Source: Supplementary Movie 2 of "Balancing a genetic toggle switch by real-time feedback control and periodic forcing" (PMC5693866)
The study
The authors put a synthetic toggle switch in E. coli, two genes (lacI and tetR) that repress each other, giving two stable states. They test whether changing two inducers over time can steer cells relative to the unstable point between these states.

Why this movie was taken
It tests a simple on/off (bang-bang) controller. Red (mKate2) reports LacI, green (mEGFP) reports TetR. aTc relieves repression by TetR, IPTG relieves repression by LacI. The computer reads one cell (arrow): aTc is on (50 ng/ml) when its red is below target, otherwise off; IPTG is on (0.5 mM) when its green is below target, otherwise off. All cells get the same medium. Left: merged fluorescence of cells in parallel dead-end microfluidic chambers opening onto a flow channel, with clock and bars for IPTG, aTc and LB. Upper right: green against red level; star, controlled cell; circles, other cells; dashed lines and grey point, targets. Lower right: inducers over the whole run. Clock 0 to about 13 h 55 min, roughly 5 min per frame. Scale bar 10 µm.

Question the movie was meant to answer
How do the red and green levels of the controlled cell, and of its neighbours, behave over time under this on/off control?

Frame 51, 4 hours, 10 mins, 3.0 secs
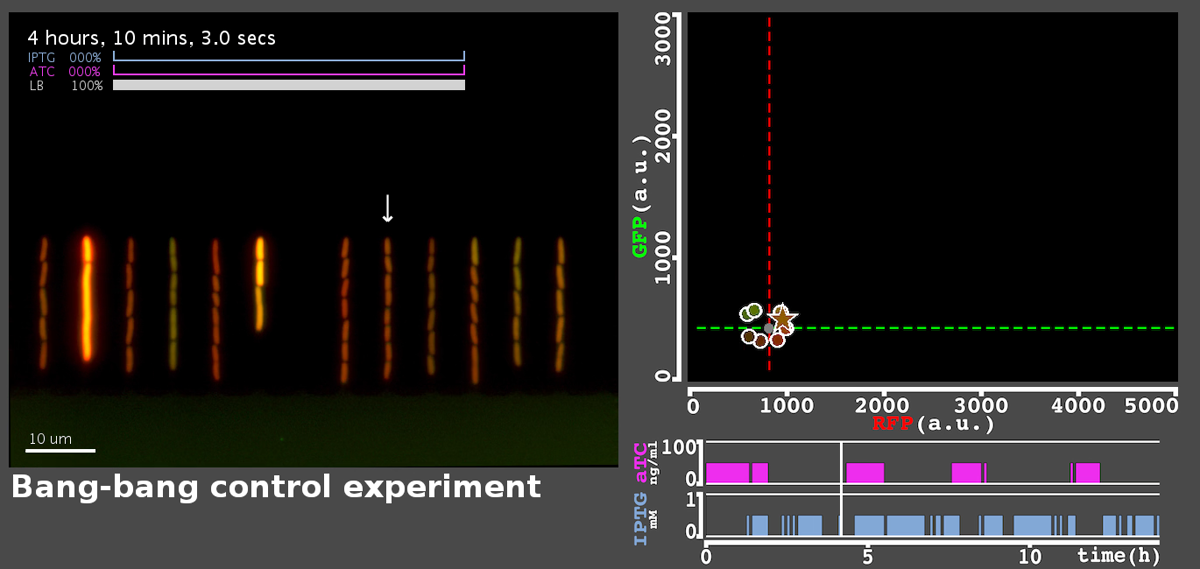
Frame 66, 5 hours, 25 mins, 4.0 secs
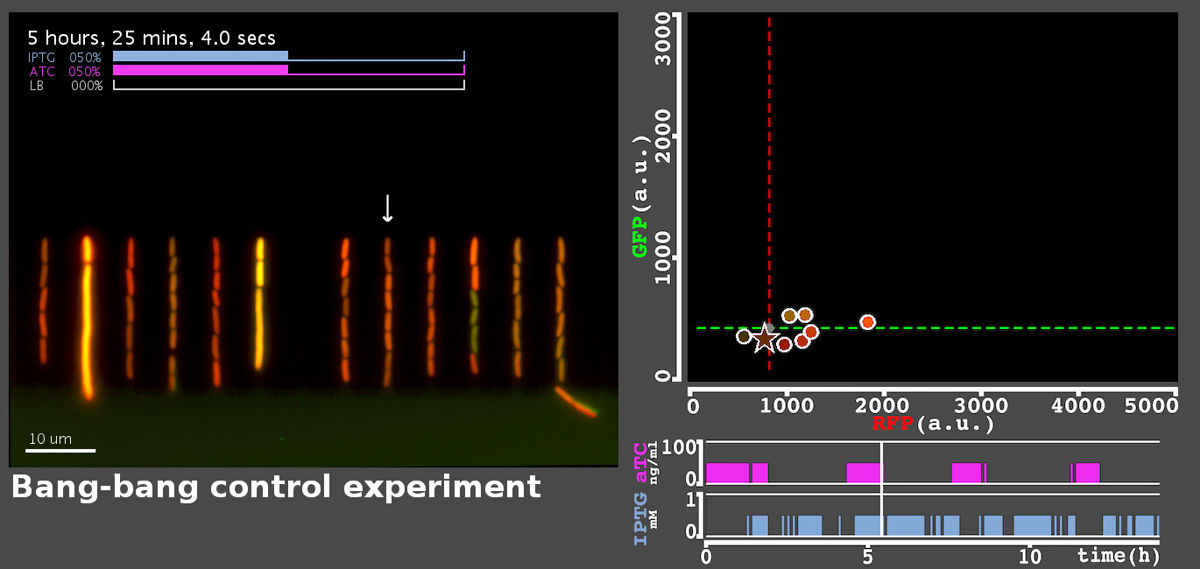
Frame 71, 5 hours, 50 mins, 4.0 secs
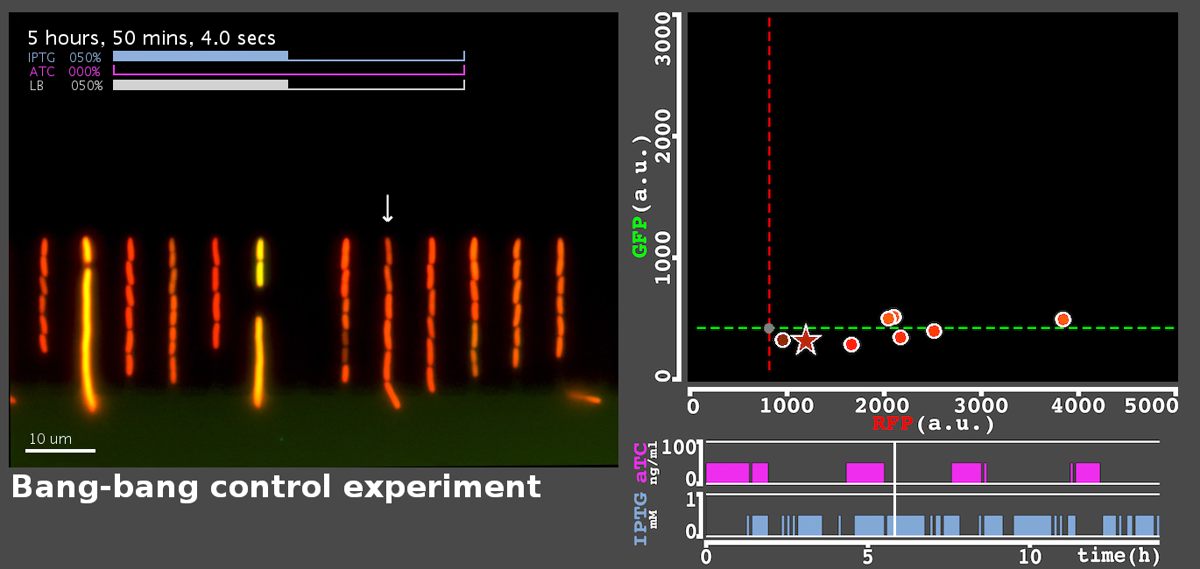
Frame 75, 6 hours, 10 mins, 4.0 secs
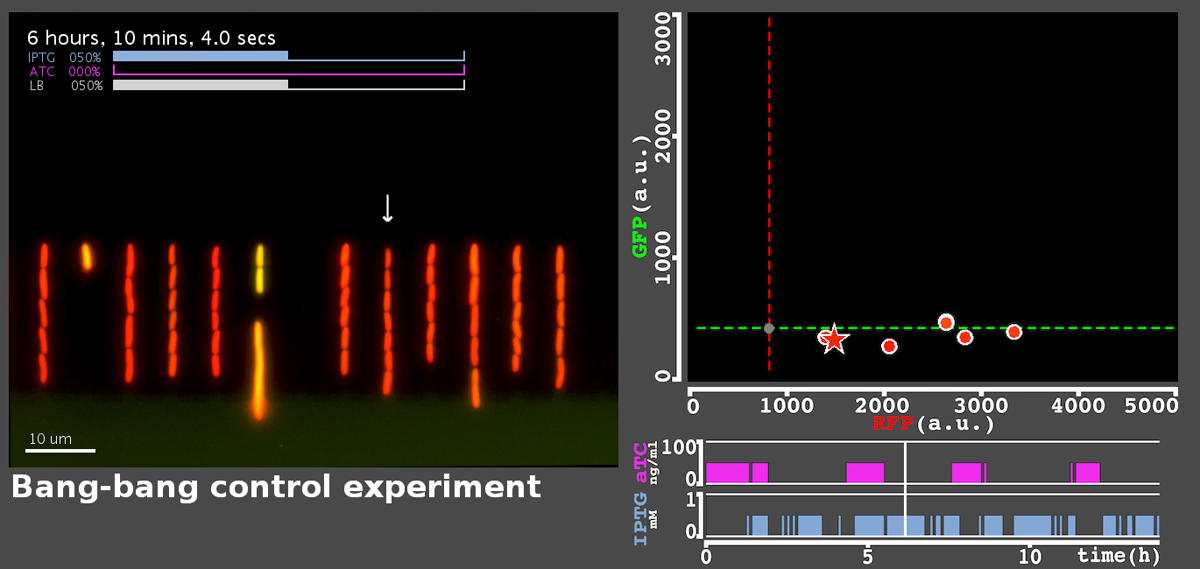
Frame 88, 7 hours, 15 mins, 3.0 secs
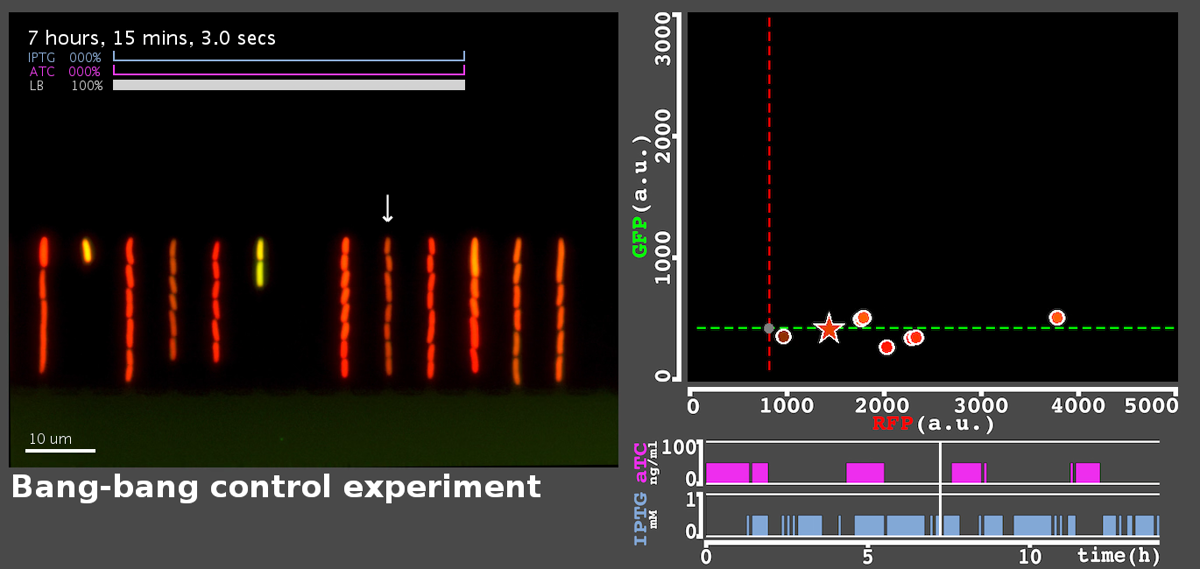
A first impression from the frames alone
Unmeasured neighbours keep making round trips with the one controlled cell instead of splitting into two states. Frames: feedback reads only one cell, yet plotted neighbours turn back toward low mKate2 near 4 h 10–5 h, 8 h and 11 h 35, and rise again after each aTc pulse; none commits to either stable state by the end. Established: cells near a toggle's unstable point should diverge when they share medium and are not individually corrected. Inference: the delayed rule becomes a train of strong pulses with a period comparable to the dilution and maturation times. Each pulse may carry every cell back across the separatrix before it commits, so the forcing, not the feedback, would hold the population.

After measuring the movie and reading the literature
Unmeasured neighbours follow the one controlled cell
When on/off chemical pulses are steered by reading one bacterium, all seven normally growing neighbours swing back and forth with it instead of splitting into two fates; the source paper already plots and states this, and explains the same effect for fixed pulses.

No one has replayed this exact pulse sequence on unread cells, and this run was not released, so the cause is inferred.

The observation is real. In this one movie, 7 of 7 plotted neighbours swing with the controlled cell through three round trips. All seven are clearly red at each of four peaks, and at the troughs none goes greener than -0.68 in log2 red/green, against about -4 to -5 in the starting green state. The spread over the eight cells does not grow: 0.48, 0.57, 0.32.

Some measurements limit it. Red is clipped at the peaks. Cells keep part of their own offsets, with rank correlations of 0.33 to 0.79 between troughs. The third trough is greener: 5 of 7 neighbours, against 2 of 7 before. Four of 12 chambers are not plotted. Their top cells become long, bright or arrested, and Methods exclude such cells by a rule set beforehand. Two of the four followed the first trough before they failed. The claim therefore covers ordinary growing cells only.

The other movies give the contrast. Under graded control, Movie 1, 13 of 13 usable chambers are redder than green at frame 60 but only 4 at frame 190, and SD rises from 0.61 to 2.65. Under fixed pulses, 8 of 9 chambers in Movie 3 and 10 of 13 in Movie 4 track the median closely. The match is looser than in the main movie: three chambers in Movie 4 follow poorly, and Movie 3 drifts redward. After release in Movie 4 the SD goes from 0.75 to 2.85.

Strong shared pulses are thus the likely cause, but this rests on analogy. Feedback still sets the timing here, two PI runs in Supplementary Figure 7 also show neighbours following, and too-fast pulses drift to red. Crossing of the separatrix was not tested. Pulses come 3.3-3.7 h apart, close to the stated 3-4 h commitment time, so resetting on each cycle may fit better than averaging.

The finding is in the source paper. Figure 3c plots this run and says that, surprisingly, all cells (n = 8) followed the controlled cell. Supplementary Figure 7i shows a second run. Figure 4 and Supplementary Figures 5, 8 and 9 give the periodic tests and the mechanism. The nearest other paper opened, PMC9295158, uses the same model for another purpose. What is left over is only the exact replay and the resetting-or-averaging question.

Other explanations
1. Selected subset, committed cells removed (about 5%). For: 4 of 12 chambers are omitted, and 2 of those followed the first trough. Against: the omitted ones show long, bright, swollen or arrested top cells, and Methods give a pre-established rule to drop cells that filamented or did not grow.
2. Shared lamp or focus artefact (under 3%). Against: the four omitted chambers share the optics but correlate at only 0.09-0.31 over the run. Not fully independent, since two of them follow early.
3. Repeated resetting by strong inducers that leave one stable state at a time, not averaging (about 35%, a version of the favoured account). For: long pulse interval; plotted red peaks of roughly 2500-3900 overlap Movie 3's final red values (frames shown and). Against: peaks are clipped in the image, and no release was made.
4. Run too short to see splitting (about 10%). Against: in Movie 1 neighbours are already split by frames 75-90, about 6-7.5 h; this run is 14 h. For: trough three is greener than the earlier ones.

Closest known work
PMC5693866 (opened): the source paper; same run, same observation, and a mechanism given for fixed forcing. Left over: no exact replay of the bang-bang sequence found in what was read. PMC9295158 (opened around search words): in silico control-based continuation using the same toggle model; it tracks unstable states and does not, in the passages read, report unread neighbours following a controlled cell. It cites Guarino and others 2020, on balancing toggle populations by pulsatile feedback, which I did not open. PMC8624834 and PMC2214838 (not opened): toggle stability and noise models.

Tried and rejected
Hidden committed cells: the four omitted chambers are filamentous or arrested, though two followed early. Growing spread across cycles: not found. Common optical artefact: not supported. My earlier Movie 1 sampling missed the closed end at y 159 and included one unlit position; redone at the right place with unlit positions removed, with the same split. The earlier Movie 3 SDs are replaced likewise. Earlier wording that cells 'stay together' in Movie 4 was too strong: 3 of 13 track poorly.

